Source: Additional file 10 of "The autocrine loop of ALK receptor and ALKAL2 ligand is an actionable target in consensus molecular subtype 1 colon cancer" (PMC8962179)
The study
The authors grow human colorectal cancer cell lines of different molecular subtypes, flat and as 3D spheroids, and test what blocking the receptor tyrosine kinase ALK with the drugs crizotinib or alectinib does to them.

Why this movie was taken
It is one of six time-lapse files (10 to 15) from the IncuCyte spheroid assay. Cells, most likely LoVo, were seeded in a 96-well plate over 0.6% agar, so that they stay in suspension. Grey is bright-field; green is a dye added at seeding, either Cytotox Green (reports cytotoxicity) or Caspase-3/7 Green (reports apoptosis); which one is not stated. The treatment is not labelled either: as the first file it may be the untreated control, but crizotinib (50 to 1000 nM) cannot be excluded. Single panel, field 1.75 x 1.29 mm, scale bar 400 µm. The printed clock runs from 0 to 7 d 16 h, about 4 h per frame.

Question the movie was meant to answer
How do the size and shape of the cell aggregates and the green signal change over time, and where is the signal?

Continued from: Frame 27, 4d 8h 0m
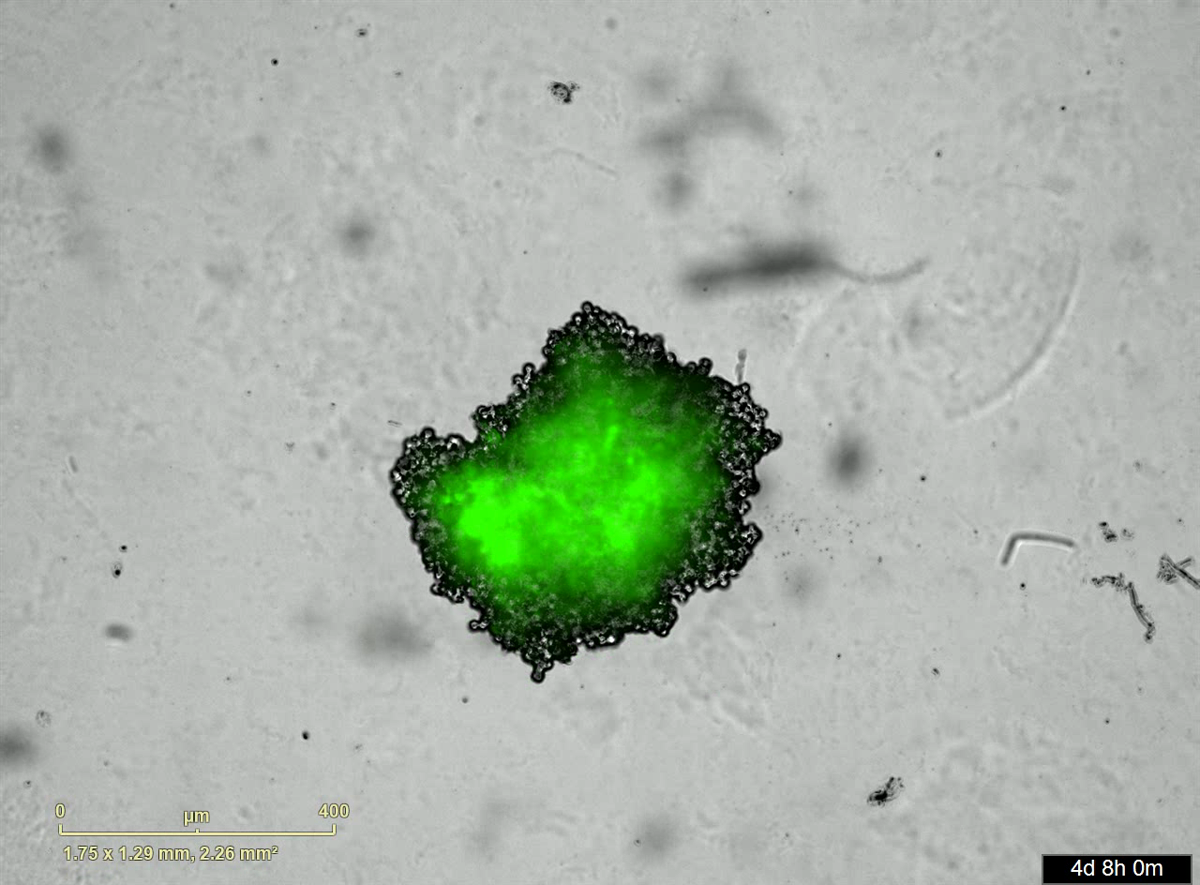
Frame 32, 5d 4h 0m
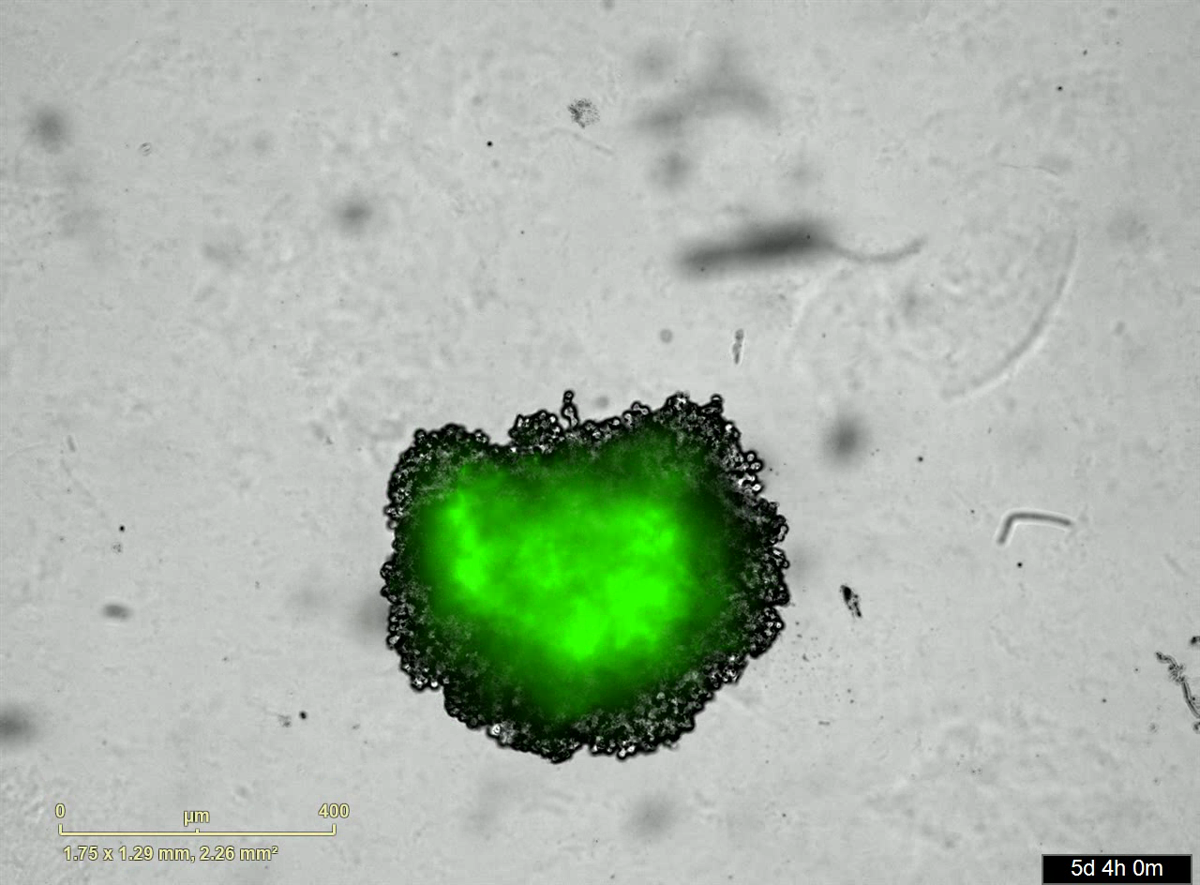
Living cells probably keep dividing around the surface, and the outline becomes smoother as the body widens. Over 20 h the projected area rises by nearly a third, from roughly 0.19 to 0.25 mm², with no cluster joining. It rises at every time point, including those with little turning, so proliferation is favoured more clearly than over the previous 4 h, although flattening or tilt may contribute.

The aggregate turns as one body by roughly 45° between 4d 12h and 4d 16h, then partly back, before drifting between 5d and 5d 4h, when some debris also shifts; fluid movement fits. After the turn, the flank opposite the hollow forms a broad, rounded arc and the side cluster becomes a wide shoulder. Dividing cells and adhesion could fill the notches, but the hollow persists with a fresh slender bud.

Dye-positive cells remain central, but their zone is growing too: the bright area rises by about a fifth and its brightest part by more. The low-signal rim nevertheless thickens, especially along the arc. Living tissue is therefore expanding faster than the dye-positive zone widens, while death, trapped dead cells or thickness deepen the signal inside.

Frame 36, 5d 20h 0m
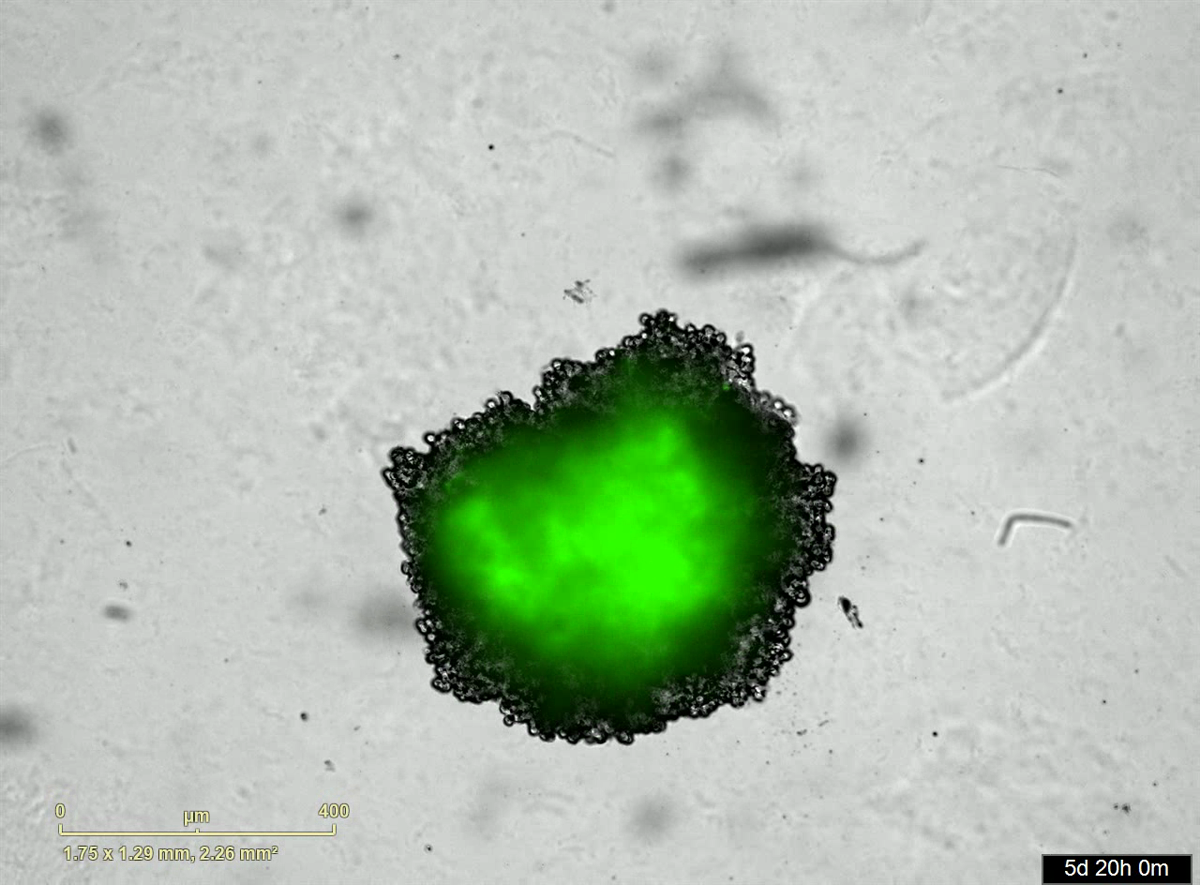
Living cells in the outer layer probably keep dividing, so the aggregate goes on growing around its dying interior. Over 16 h its projected area rises by roughly a sixth, from 0.25 to 0.29 mm². It widens gradually until 5d 16h, before the whole body drifts and turns by about 15 to 20° in the last 4 h, so turning alone cannot explain the gain. No cluster joins, although tilt or flattening may still contribute.

The hollow first narrows into a notch between two lobes and is only a slight indentation after the turn. Dividing cells and adhesion could close it, but the last step may be partly a changed view. Buds there shift and shorten rather than growing into lasting branches.

The two brightest dye-positive regions now nearly merge, and the bright area grows by about a fifth, keeping pace with the outline. Further death in a poorly supplied core fits, as does greater thickness, and saturation hides the rate. The body is now about 500 µm across, the size at which colorectal HT29 spheroids show a dying core (PMC5352092). The rim stays mostly dye-negative, so death remains localized.

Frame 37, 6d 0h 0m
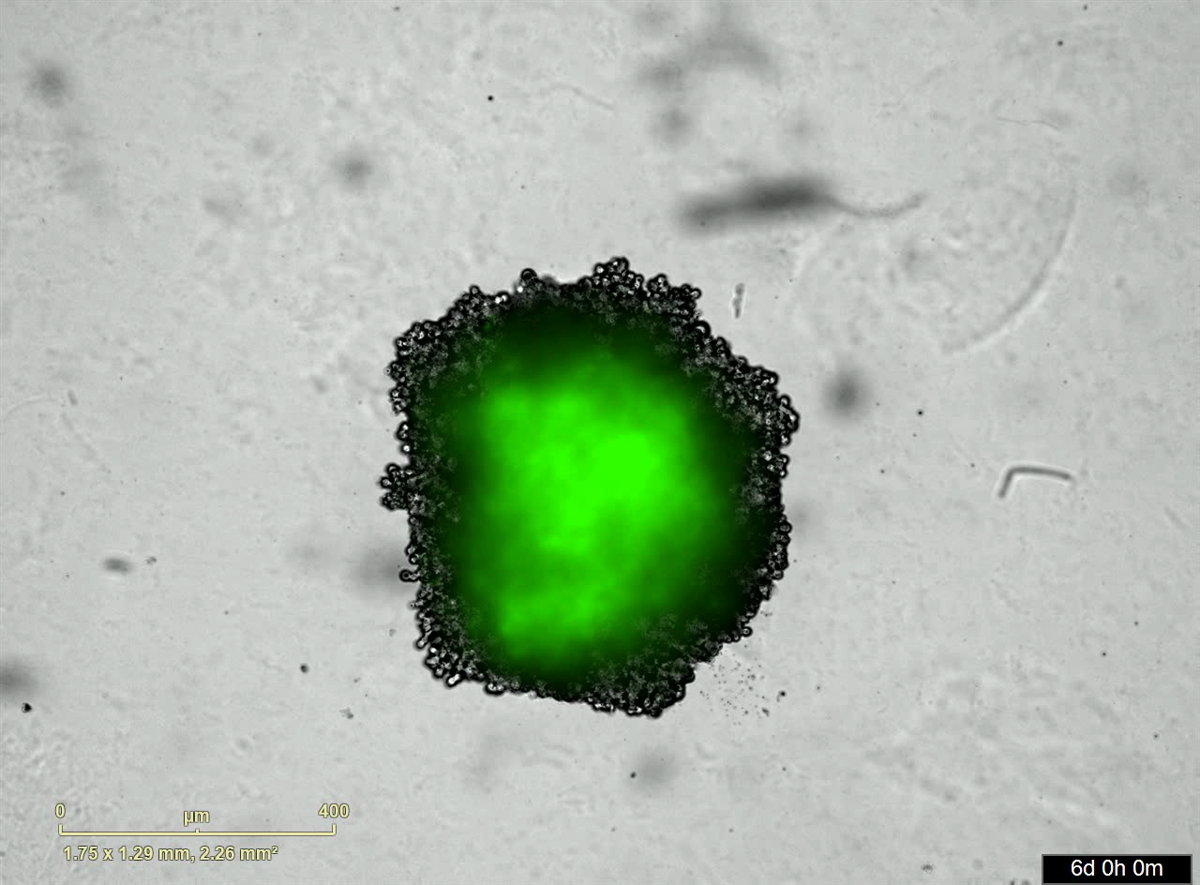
The aggregate turns as one cohesive body by roughly 70° and continues to grow. Projected area rises by about 6%, from 0.29 to 0.31 mm², in line with the steady gain before; in-plane turning cannot produce this, though tilt may add to it. The lobes and the pattern of dye-positive regions keep their relative places through the turn, so adhesion still binds rim and core together. The fixed fibre and debris shift with the aggregate, so most of its apparent drift is movement of the imaging field; the rotation is real and probably fluid-driven.

A short bud of round, dye-negative cells now projects beside the former hollow. Dividing cells not yet pulled in could form it, or the turn may have exposed cells already there.

Dye-positive cells stay interior, without advancing through the rim, and the total dye signal hardly changes. The two bright regions are again clearly separated by dimmer tissue, so their near-merger at 5d 20h was probably partly a viewing effect rather than spreading death. Fine particles beside the rim could be shed debris, but their origin is unclear.

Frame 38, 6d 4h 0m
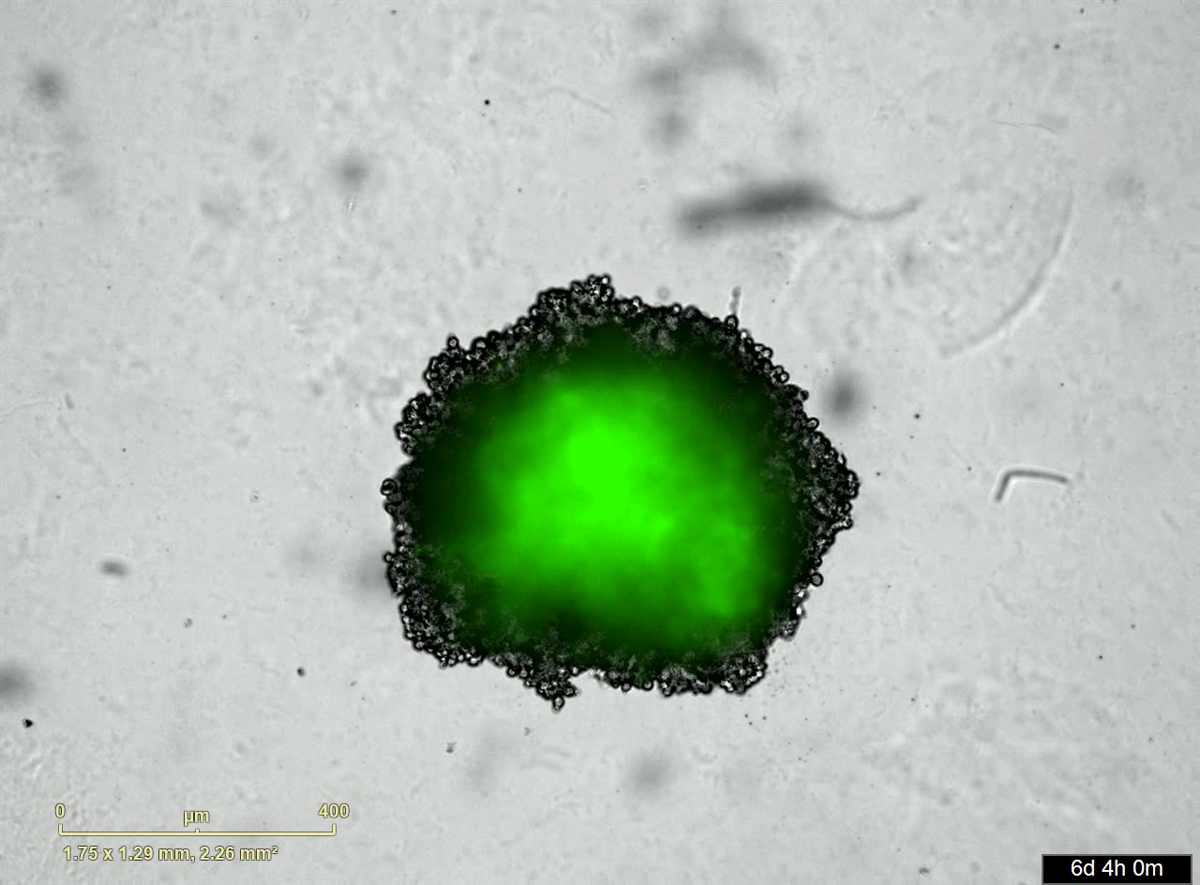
The aggregate again turns as one cohesive body, by roughly 75°, and may be slightly larger. Its lobes, the bud and both bright dye-positive regions swing through a similar angle, while the debris shifts only slightly, so this rotation occurs almost in place and is probably fluid-driven. Along matched axes the outline goes from about 590 to 620 µm and from about 665 to 675 µm with no cluster joining. Continued division fits, but tilt could account for so small a gain over 4 h.

The bud of round, dye-negative cells travels with the mass and still projects beside a notch. It is therefore an attached outgrowth that adhesion has not yet pulled in. The fine particles seen earlier do not turn with the rim; fewer remain near their old site, so they are loose material rather than attached cells.

Dye-positive cells remain interior, and the largely negative rim is intact all round, with no sign that death is spreading outward.

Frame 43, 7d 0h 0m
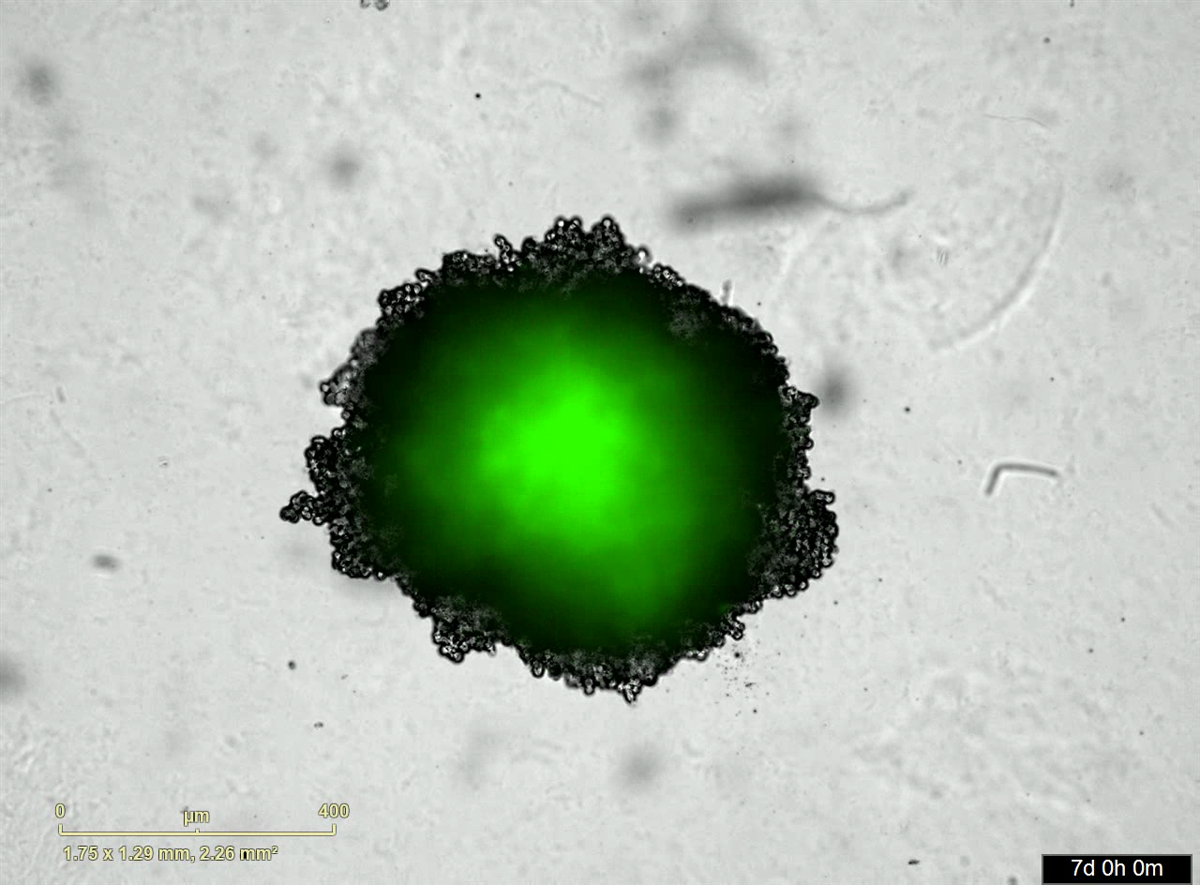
Living cells at the surface probably continue to divide, so the aggregate enlarges while its dye-positive interior stays enclosed and stops gaining signal. Over 20 h its outline grows from about 695 by 630 to 810 by 705 µm including projections, and its area by nearly a fifth, to 0.38 mm². It widens steadily through 6d 16h with little turning and no cluster joining, so growth is likelier than a changed view. The body then turns about 10° one way and about 30° the other by 7d, probably moved by fluid, which makes the last step less certain.

The new rim is more ragged, with round, dye-negative cells forming lobes and short buds between notches. Division at the edge probably still outruns the pulling-in by adhesion.

The second bright dye-positive region fades into a diffuse halo around one central zone, mostly before the larger turn. The bright area shrinks by about 15%, while the total dye signal stays level as the tissue grows. Fewer newly dying cells could explain this, as could older dead cells breaking down or thicker tissue blurring and hiding the signal, so it need not mean less death. The dim outer layer is broader and intact. More fine particles lie beside the rim, possibly shed debris.

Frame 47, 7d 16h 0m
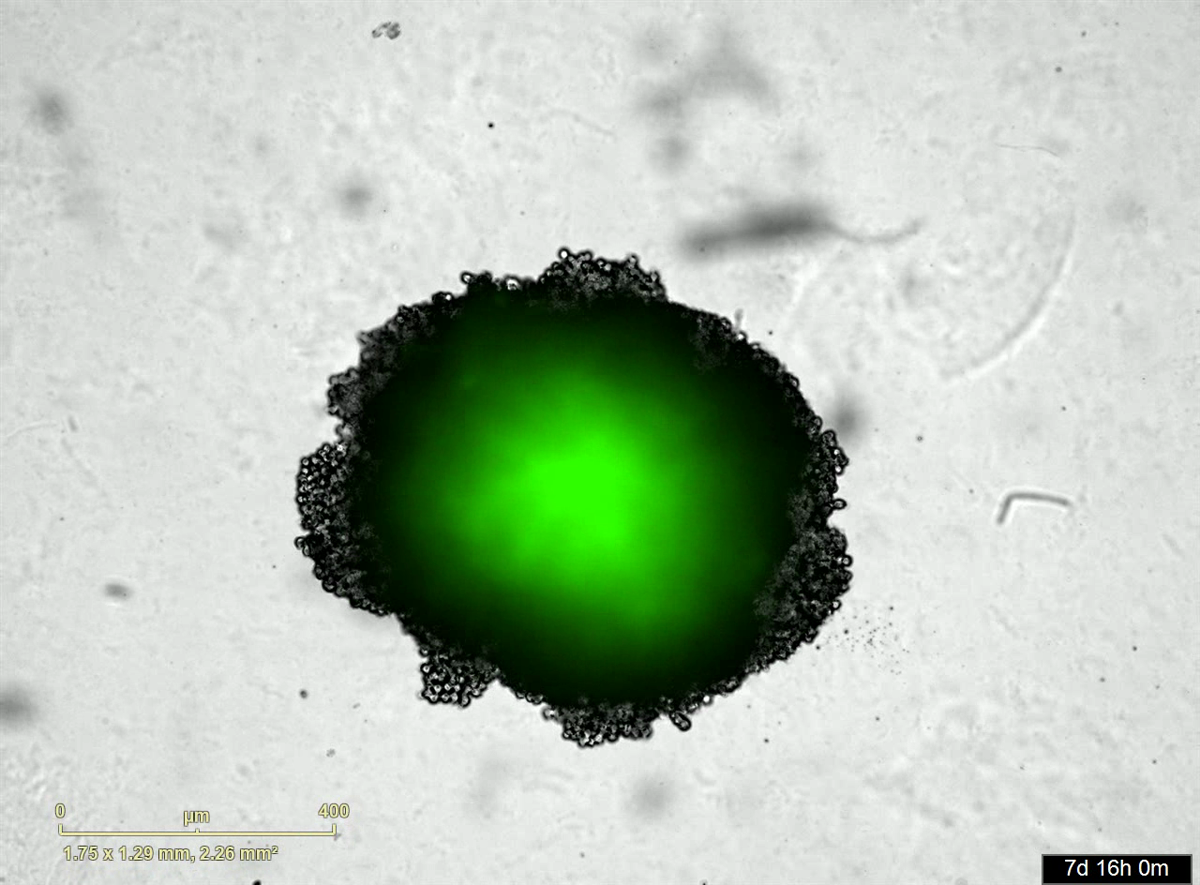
The aggregate keeps growing, a little more slowly, while adhesion packs and smooths its surface. Over 16 h the overall span barely changes, from about 810 by 705 to 805 by 725 µm, because projecting buds are lost, but the projected area still rises by about 10%, from 0.38 to 0.41 mm², with little turning and no cluster joining. The dense body broadens almost to the edge along several flanks. The slender bud beside the former notch is replaced by a blunt lobe, while other round cells stay grouped in distinct lobes between smoother stretches. Continued division that fills gaps fits best; rearrangement or flattening of existing cells may add to it.

Dye-positive cells remain in one central zone with a diffuse halo, and the total signal rises only slightly, by about 5%. The outer layer stays largely negative. A starved core with retained dead cells inside a surviving shell is the likeliest reading, although no oxygen or hypoxia marker confirms it. The fine particles drift away from the rim, confirming they are loose.

Over the week, sustained growth and localized death resemble an untreated spheroid, but cannot exclude weak ALK inhibition without a labelled control.

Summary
Carcinoma cells denied anchorage survive by holding on to one another, and here they build a living shell around a dye-positive interior. At 0 h the cells form a loose, gapped chain of lobes, about 200 by 370 µm, with satellites around it. The gap closes and about half of the satellites are gone within 4 h; larger clusters join until about 1d 4h, and adhesion and tension draw the arms in by day 2. After that no sizeable cluster joins, yet the outline area climbs at nearly every time point: 0.08 mm² at 2d, 0.11 at 3d, 0.25 at 5d 4h, 0.31 at 6d and 0.41 at 7d 16h. Proliferation, mainly near the surface, is the likeliest cause.

Dye signal builds up inside from day 1, while most rim cells stay negative. Early signal probably reflects anoikis or seeding damage, with trapped dead cells; later, poor oxygen and nutrient supply becomes more plausible. From about 6d the total signal levels off while the tissue keeps growing. Over the last 16 h the span barely changes, but the area still gains about 10% as the surface smooths.

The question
The movie answers the descriptive question largely, but the drug question only by comparison. The aggregate goes from scattered, loose clusters (0d 0h) to one lobed mass (3d, 4d 8h) and then a larger, rounder body with a ragged edge (6d, 7d 16h). The main mass grows about eightfold in outline area, or about fivefold against all clusters at the start. The dye signal is weak and patchy at first, concentrates inside by day 2 to 3, and ends as one central zone with a diffuse halo; the rim stays mostly negative. Saturation and thickness prevent measuring a death rate, and the unnamed dye leaves apoptosis and membrane damage unseparated. Among the six files of this assay, only this one and file 13 keep growing (file 13 to about 0.47 mm²). In files 11, 12, 14 and 15 the main mass ends at about 0.07 mm² or less, bright almost to its edge. This well therefore behaves like the untreated or least inhibited condition, but none of the files is labelled.

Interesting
1. Interior death appears early. Dye accumulates by day 1, when the body is under 200 µm wide, and two bright regions later turn with the mass for days. In HT29 colorectal spheroids a dying core was seen only above about 500 µm (PMC5352092), a width reached here near 5d 20h. Cells killed early may remain trapped as a lasting record. Moderately sure; tissue thickness also adds brightness. Test: pulse a second death dye at day 4 and stain sections for hypoxia and cleaved caspase-3.

2. The surface is uneven. Round cells sit in loose lobes beside smoother, dense stretches, still at 7d 16h. Adhesion may be weaker there, or division locally faster. The pattern is clear, its cause uncertain. Test: image E-cadherin and EdU in sections, and track sparsely labelled cells.

3. The core's signal changes late. Its brightest area shrinks from about 6d, two bright regions give way to one zone with a halo by 7d, and total signal stays level while the outline grows by about a fifth between 6d 4h and 7d. New death may be slowing, old dead cells may be breaking down, or thicker tissue may hide the light. Low confidence. Test: clear the spheroids and image them by light-sheet, with viability staining.

